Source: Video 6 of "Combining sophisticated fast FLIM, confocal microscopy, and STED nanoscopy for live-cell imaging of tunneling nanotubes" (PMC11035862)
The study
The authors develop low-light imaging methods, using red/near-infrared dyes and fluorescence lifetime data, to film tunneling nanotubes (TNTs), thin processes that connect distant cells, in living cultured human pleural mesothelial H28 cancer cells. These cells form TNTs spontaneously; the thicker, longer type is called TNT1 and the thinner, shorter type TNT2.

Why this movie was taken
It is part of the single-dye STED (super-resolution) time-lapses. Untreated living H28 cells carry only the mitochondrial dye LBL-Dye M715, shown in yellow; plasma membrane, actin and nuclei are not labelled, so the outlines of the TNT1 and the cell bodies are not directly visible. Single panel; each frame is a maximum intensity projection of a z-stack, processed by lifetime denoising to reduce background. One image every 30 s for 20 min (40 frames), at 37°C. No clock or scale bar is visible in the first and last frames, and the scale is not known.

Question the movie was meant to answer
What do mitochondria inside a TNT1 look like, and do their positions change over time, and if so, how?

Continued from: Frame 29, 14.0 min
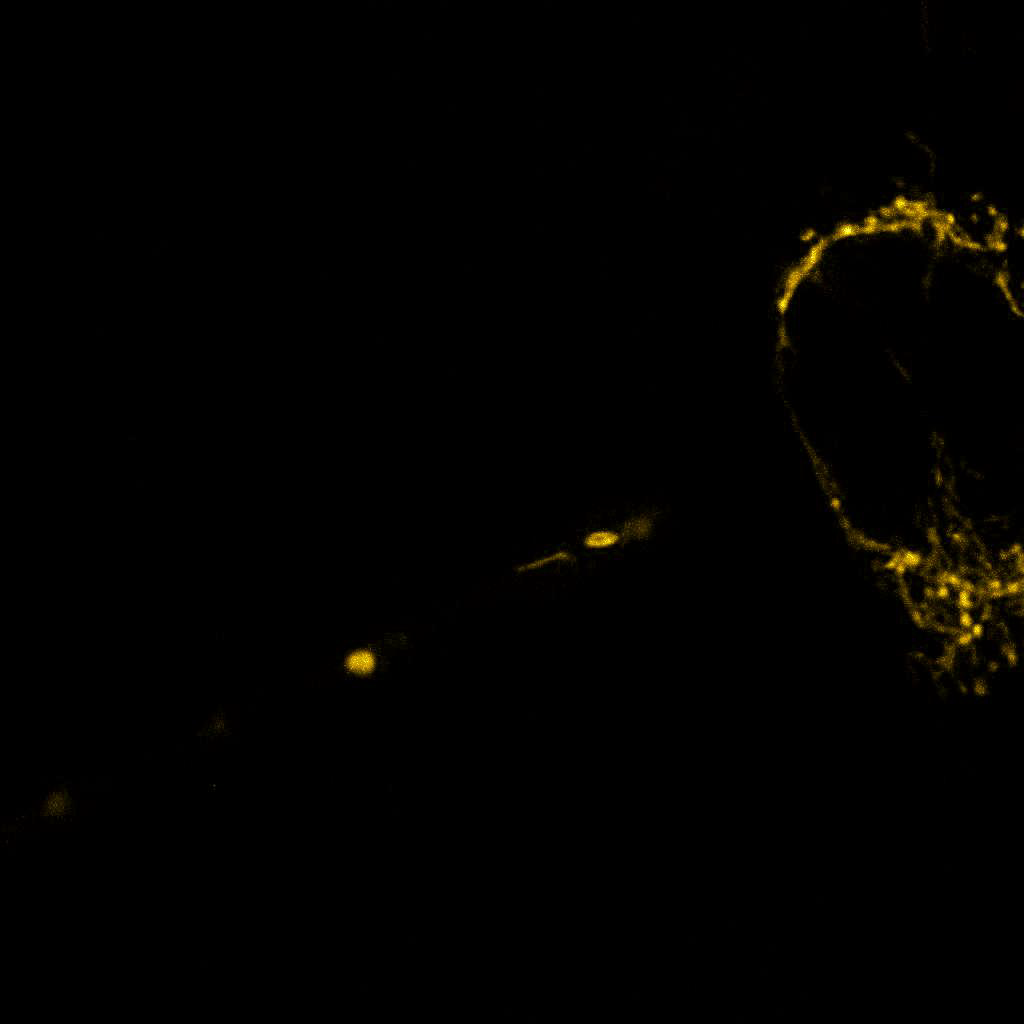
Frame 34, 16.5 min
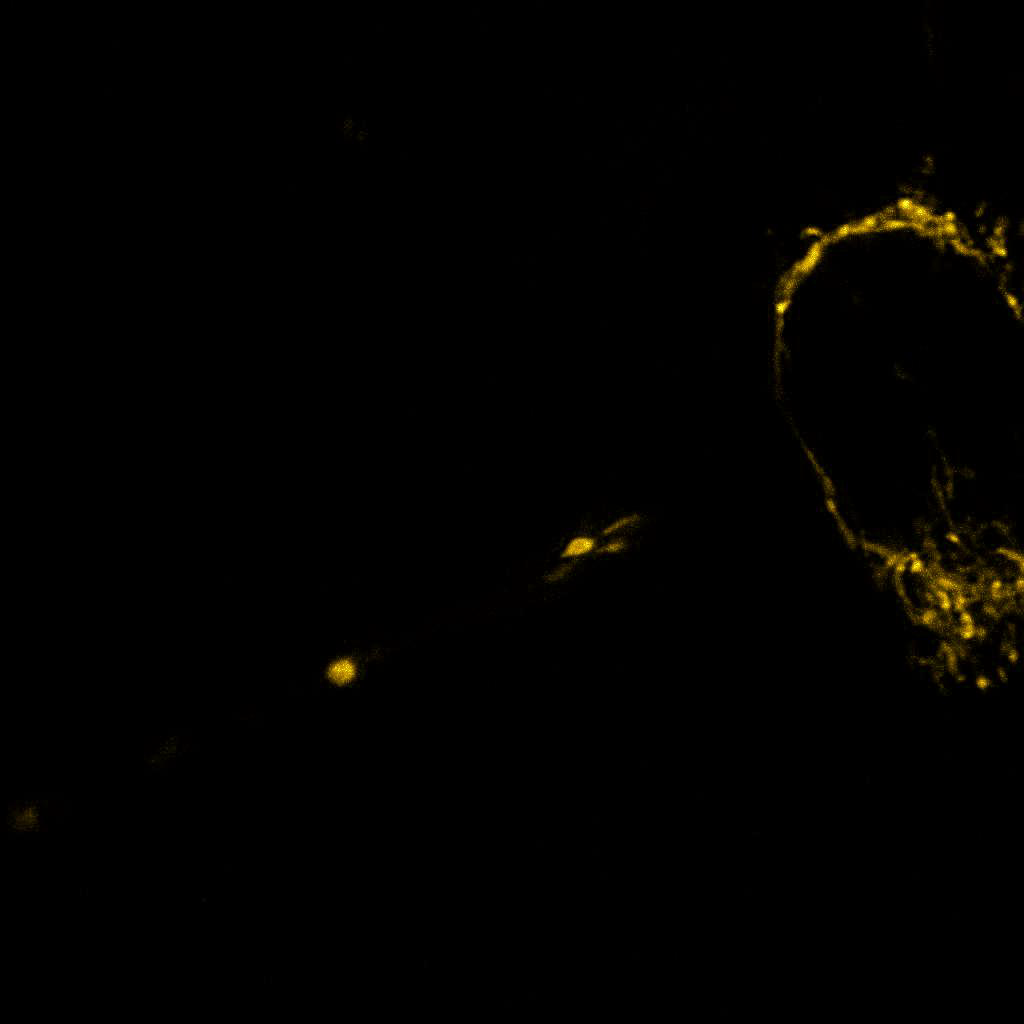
Mitochondria near the visible cell shuttle back and forth within the inferred TNT1, while those farther out keep creeping outward. The ring-like oval's jump was not sustained: by 14.5 min it slips back over its dim remnant, returns outward by 15.0 min, pauses, then advances slightly by 16.5 min. Opposing kinesin and dynein pulls could produce this, with the oval's pointed outward end probably under tension.

Ahead of it, the thin rod shortens and a second piece appears by 14.5 min. Both largely vanish at 15.0 min, one rod returns, two lie staggered at 16.0 min, and only a dim streak remains at 16.5 min. The two together carry over twice the signal of the lone rod at 15.5 min, and fission shares signal rather than adding it, so separate mitochondria crossing focus are more likely. The remnant stretches into a filament and, by 16.5 min, two arms lie side by side behind the oval, suggesting room or tracks for more than one mitochondrion.

The original ring-bodied mitochondrion moves least; the faint dot ahead travels over twice as far, mostly by 15.5 min. Uniform tube drift therefore cannot explain all this motion. The ring now looks compact, round and featureless, but its edge stays blurred, so defocus may hide its inner structure as well as any true rounding.

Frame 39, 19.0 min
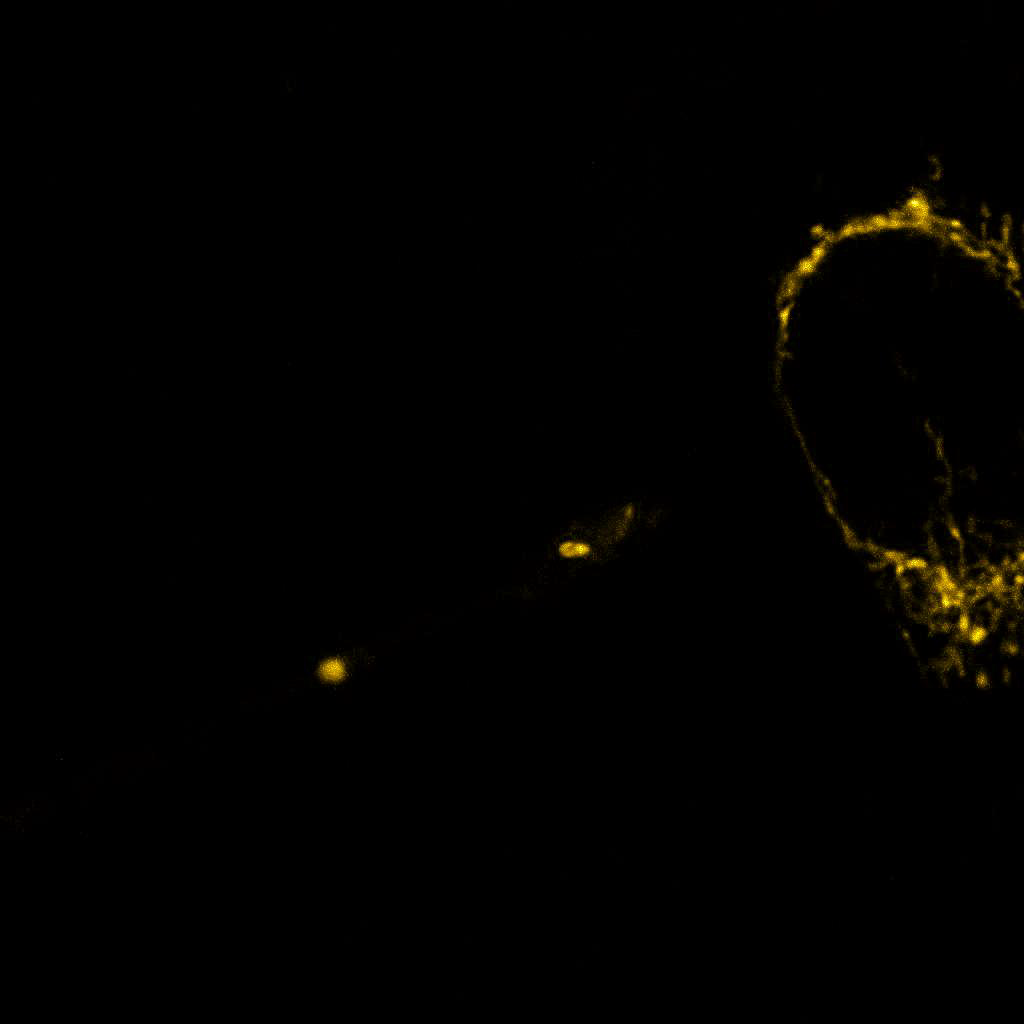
The oval mitochondrion leading the group near the visible cell stays almost stalled, while the thin rod ahead of it reappears and then drops out. At 17.0 min a sharp, bright rod lies farther out than the dim streak seen at 16.5 min; the streak may have moved outward, or the outer rod of 16.0 min may have returned to focus. At 17.5 min it is a dot with a thin leading piece, and a short tail from the oval points toward it. It then fades to a trace, so fission, stretching or loss of focus remain possible.

The oval lunges outward at 18.5 min but is pulled back by 19.0 min, consistent with opposing motors or a tether. Its dark centre comes and goes, probably a loop turning rather than repeated swelling. The two arms behind it curl, then blend into a diffuse streak.

The compact round mitochondrion creeps outward until about 17.5 min, then stops. The faint dot beyond advances farther, mostly by 17.0 min, and the farthest mitochondrion reaches the edge of the imaged field by about 17.5 min. Both then all but vanish within about a minute of each other. The cell-body network stays bright, so uniform bleaching is unlikely. The farthest one has broadened as it dimmed, so the suspended distal tube probably tilted out of the imaged depth, although dye loss or denoising of dim signal could add to this.

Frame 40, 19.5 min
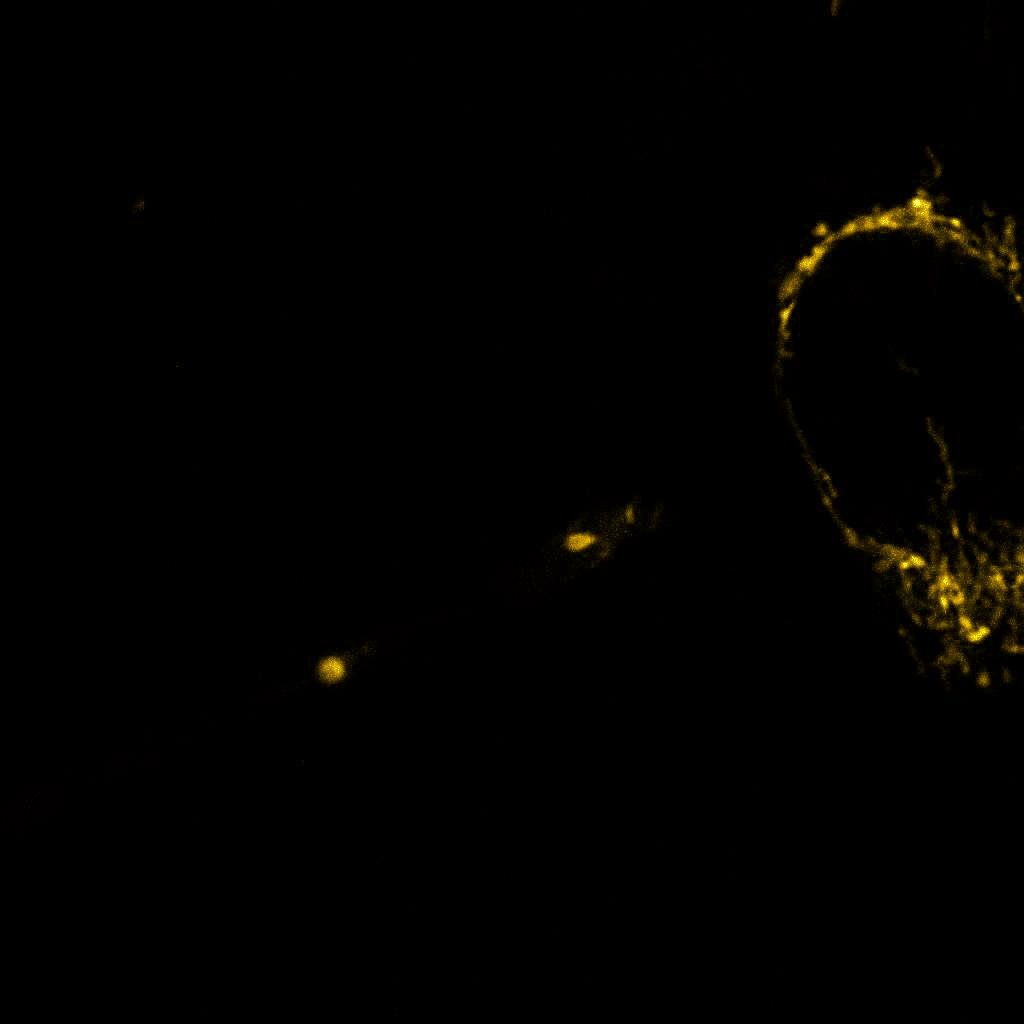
The oval mitochondrion slips a little farther back toward the visible cell, so its lunge at 18.5 min has brought no lasting outward gain. The compact round mitochondrion and the cell's network hold their places, so drift of the whole sample cannot explain the slip. Opposing motors or a tether remain likely causes. The oval's dark centre fills again, which fits a loop turning or folding better than lasting swelling.

Behind it, the diffuse streak resolves into a short rod nearest the cell and a faint arm beside the oval, so the two arms had probably overlapped or blurred rather than merged. The thin rod's trace ahead is now almost undetectable.

The round mitochondrion remains stalled, while the cell-body network reshapes only locally. Over the whole movie, mitochondria in this inferred TNT1 change position individually, with pauses and reversals superimposed on slow outward creep. Delivery into another cell is not shown.

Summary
An H28 cell appears to hold separate mitochondria in a TNT1, inferred from their alignment because only mitochondria are labelled. In other systems, kinesin and dynein move mitochondria along microtubules, and in related cells TNT1s do contain microtubules [PMC7174938]; here the motors and tracks are guesses.

At 0.0 min a branched cluster, rods, a ring-like oval, a dot and a long, strand-linked mitochondrion occupy the tube. Until 1.5 min they move both ways; by 4.5 min outward travel dominates. One mitochondrion probably turns back and joins or overlaps the cluster between 6.0 and 7.5 min. The cluster then releases a small mitochondrion by 11.0 min and a larger oval by 14.0 min. The oval slips back at 14.5 min, recovers, lunges at 18.5 min and retreats.

The original ring-bodied mitochondrion creeps steadily outward, becomes compact and stalls near 17.5 min. Between 12.5 and 14.0 min the outer tube also shifts sideways as one. More distant mitochondria advance, the farthest reaching the edge of the field by about 17.5 min, but fade almost completely by 19.0 min. The cell-body network persists around the probable nucleus, reshaping mostly locally.

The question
Mitochondria in the inferred TNT1 are separate and varied: ringed, round, rod-like, tailed or branched (0.0, 4.5, 9.0 and 16.5 min). Their positions do change. The original ring-bodied mitochondrion travels outward by about six of its own widths between 0.0 and 17.5 min, while others pause, run and reverse (6.0–7.5 and 14.0–15.0 min). Neighbours moving in different directions show that drift alone cannot explain this.

The movie answers clearly that appearance varies and positions change, but only partly how. Signal is roughly conserved when bodies meet and part (2.0–5.0 min), so several apparent mergers are real meetings. Some soon come apart, but motors, fusion versus overlap, and delivery to a partner cell remain unresolved. Identities are uncertain where mitochondria overlap or fade, and the unknown scale prevents real speeds being given.

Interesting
1. The cluster near the cell may act as a mitochondrial depot. It releases mitochondria and apparently takes one back, yet no mitochondrion is clearly seen crossing from the cell-body network to refill it. Moderately sure. Test: photoactivate cell-body or cluster mitochondria separately, with membrane and microtubule markers.

2. The original ring-bodied and farthest mitochondria creep outward by broadly similar amounts through 16.5 min, and the tube visibly shifts sideways, so slow tube movement may carry both. However, their individual steps are barely correlated, so a shared carrier can be only part of the explanation; slow motor pulling of each is at least as likely. Low confidence. Test: track marks bleached into a membrane or actin label alongside mitochondria, then perturb microtubules or motors.

3. The distal mitochondria fade while the cell network stays bright. The farthest nearly doubles in apparent width as it dims, and the ring blurs abruptly at 14.0 min, around the sideways shift. I am moderately sure that the suspended tube leaves focus, so late rounding there may be partly apparent. Genuine rounding is still likely for the ring, which became round while sharp (by 3.0 min). Loss of membrane potential makes mitochondria round up with ring-like profiles elsewhere [PMC5762872], and dye under STED light can cause swelling [PMC9907107], so local light damage remains possible. Test: deeper z-stacks, varied STED dose, and a potential reporter with a potential-independent matrix marker.

